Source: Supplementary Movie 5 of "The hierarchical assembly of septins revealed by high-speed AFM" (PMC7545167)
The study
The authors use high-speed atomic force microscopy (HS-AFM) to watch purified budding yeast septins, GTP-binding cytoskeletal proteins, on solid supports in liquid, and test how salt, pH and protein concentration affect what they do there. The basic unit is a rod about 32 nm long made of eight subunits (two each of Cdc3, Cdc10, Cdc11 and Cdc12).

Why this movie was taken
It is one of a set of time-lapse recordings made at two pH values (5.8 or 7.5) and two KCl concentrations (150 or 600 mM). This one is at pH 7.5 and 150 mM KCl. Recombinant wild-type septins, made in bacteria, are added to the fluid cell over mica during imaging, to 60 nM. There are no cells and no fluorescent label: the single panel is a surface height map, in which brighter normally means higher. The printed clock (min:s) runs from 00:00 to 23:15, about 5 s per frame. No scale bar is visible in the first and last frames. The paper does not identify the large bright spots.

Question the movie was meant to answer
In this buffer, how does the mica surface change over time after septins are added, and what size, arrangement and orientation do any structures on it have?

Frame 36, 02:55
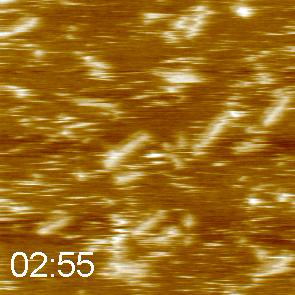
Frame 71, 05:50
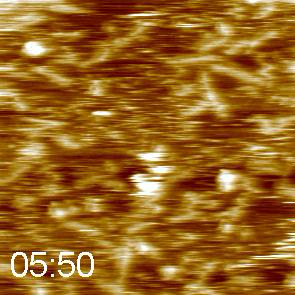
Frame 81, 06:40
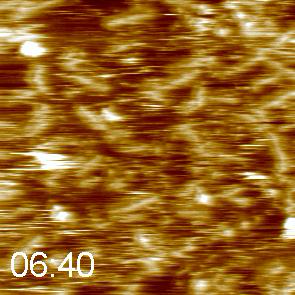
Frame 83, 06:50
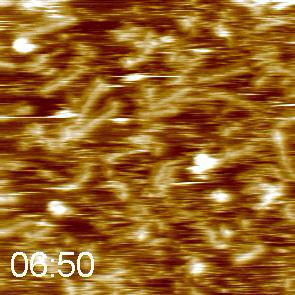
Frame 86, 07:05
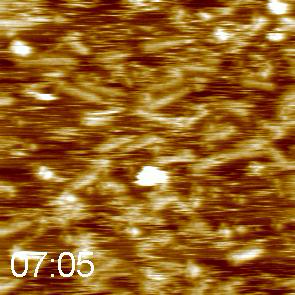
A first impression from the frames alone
The same rising diagonal is favoured on open mica, lost, then returns and outlasts the filaments that carry it. At 02:55 most resolved segments already rise to the right although they barely touch. By 05:50 filaments point in several directions. From about 07:00 the same diagonal returns and strengthens until about 18:00, while single strands turn over in seconds. Crowding can make stiff rods parallel but does not choose a direction, and it can hardly act on isolated segments. A weak field-wide bias (mica lattice, fluid flow, tip sweep, or imaging distortion from sideways motion), amplified by crowding, would explain both phases. This is inference; memory passed between neighbours is the rival.

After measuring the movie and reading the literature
Septin rods lean one way before crowding
In one recording, sparse septin rods on mica lean about two-to-one (213 of 323 diagonal rods) toward the diagonal that the crowded layer later adopts; the shared direction could be coincidence, and what sets it was not tested.

No test here can name the cause: mica and scan were not rotated separately, and there is no trace/retrace pair. The early-to-late link rests on one movie.

The reader saw a rising diagonal among isolated septin segments at 02:55, its loss by 05:50, its return, and its survival beyond individual strands.

The early lean is present but weaker than frame 36 suggests. That frame (7 of 8 rising) is among the most biased. Without it, 213 of 323 diagonal rods in frames 21-70 rise (0.66, interval 0.62-0.70), in every half-field and with no carry-over between frames. Counting mirrored frames by eye gave 33 of 51, partly unblinded because I had seen some frames; a separate segmentation gave 88 of 130. Against it, the same detector leaned weakly the other way in nearly empty frames (50 of 118), and whole-field texture showed almost no early bias, although two of those measures masked bright rods.

The loss is a brief dip, 27 of 58 in frames 71-80, not clear in the Fourier measure.

The late order is strong. Asymmetry climbs from +0.07 near 7 min to +0.44 near 17 min and falls to +0.10 by the end. In frames 181-240, 15 of 15 sub-regions rise, with the excess near 25-30 degrees, while the strand pattern decorrelates over about 20-40 s. Decorrelation includes shuffling and noise, so real turnover may be slower. By 22:15 the direction survives only at fine scale; the coarse band is slightly negative.

Crowding and templating explain how order grows and persists (Figs. 1g, 6), but not readily a lean among sparse rods. A fixed scanner shear should not vanish for a minute, and Movie 6 falls rather than rises. Tip push on mobile rods is not excluded. Movie 4 aligned later without a clear early lean, by a measure that may miss one. Directions differ among preparations, as chance or differently mounted mica would both give.

The source paper says early rods deposit in all orientations, that this movie's final filaments lie in all orientations, and that imaging does not influence direction. It plots no orientation against time for this movie. Mica-set direction is known for designed nanorods and amyloid fibrils. What remains new is a weak, two-to-one lean in native septins, in one recording, whose cause is open.

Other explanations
1. Crowding alignment with a chance direction, early lean unrelated. FOR: one movie; direction differs among preparations; alignment with coverage is the paper's Fig. 1g; Movie 4 flat while sparse. AGAINST: early lean CI 0.62-0.70 needs its own cause. About 30%.

2. Templating or memory between neighbours. FOR: late orientation maps correlate 0.71-0.82 between adjacent windows in frames 201-255; the paper shows ~80% of a second layer aligned with the first (Fig. 6e). AGAINST: early frame bias has no autocorrelation (-0.10); the 141-160 map does not predict later maps (-0.14 to 0.19). About 15% as sole cause.

3. Imaging distortion or tip push shearing mobile rods. FOR: rods are mobile, and no trace/retrace pair exists. AGAINST: no odd/even-frame alternation; early mean cross-correlation peak at (0,0) and (0,-1) px, though leakage from the static clock could pull this to zero; late drift <=1 px per frame; a fixed shear should not vanish in frames 71-80. About 15%.

4. Horizontal scan streaks. They dominate near-horizontal power but are mirror-symmetric if level; the lean persists at >=30 deg (99 of 153). Unlikely.

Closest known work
Nearest opened: PMC12987978 (passages, Nat Commun 2026). Designed protein nanorods on muscovite, 3 M KCl, HS-AFM; virtually every visible rod lies along one direction, and a biased potential from mica hydration is proposed. Same: a direction present among deposited rods that the dense phase keeps. Differs: lattice-matched designed rods, near-complete order, high salt.
PMC11476711 (opened, passages): amyloid beta 25-35 fibrils grow along three mica directions. Same: mica sets direction. Differs: epitaxial fibrils, three directions.
PMC7545167 (source, opened): coverage-driven alignment and templating of septins; no early directional lean.
PMC11473364, PMC10709145 (search abstracts only): FtsZ filaments order through treadmilling or density.
PMC8099429 (search abstract only): animal septins on lipid.

Left as new: a weak (about 2:1) lean of sparse native septin rods, sharing sign with the later layer, in one recording.

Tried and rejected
- First Fourier and matched-filter passes masked bright spots and so removed bright early rods; a check failed its positive control (frame 36, 2 of 8). Its early null (204 of 400) is reported but not relied on.
- The call-33 detector was changed after that failure, so it was chosen knowing frame 36; frame 36 is left out of its count.
- That detector fails in the dense film (locks onto spots), so late claims rest on Fourier and tensor measures.
- First Fourier attempt returned no output.
- Raw Fourier peak angle is contaminated by horizontal streaks; the mirrored excess was used.
- Odd/even-frame alternation: none.
- Tip-push displacement test: none found, but possible clock leakage was not rechecked.
- Three-direction mica signature: not testable, steep rods are poorly resolved.
- Movie 7: refused by the movie limit.

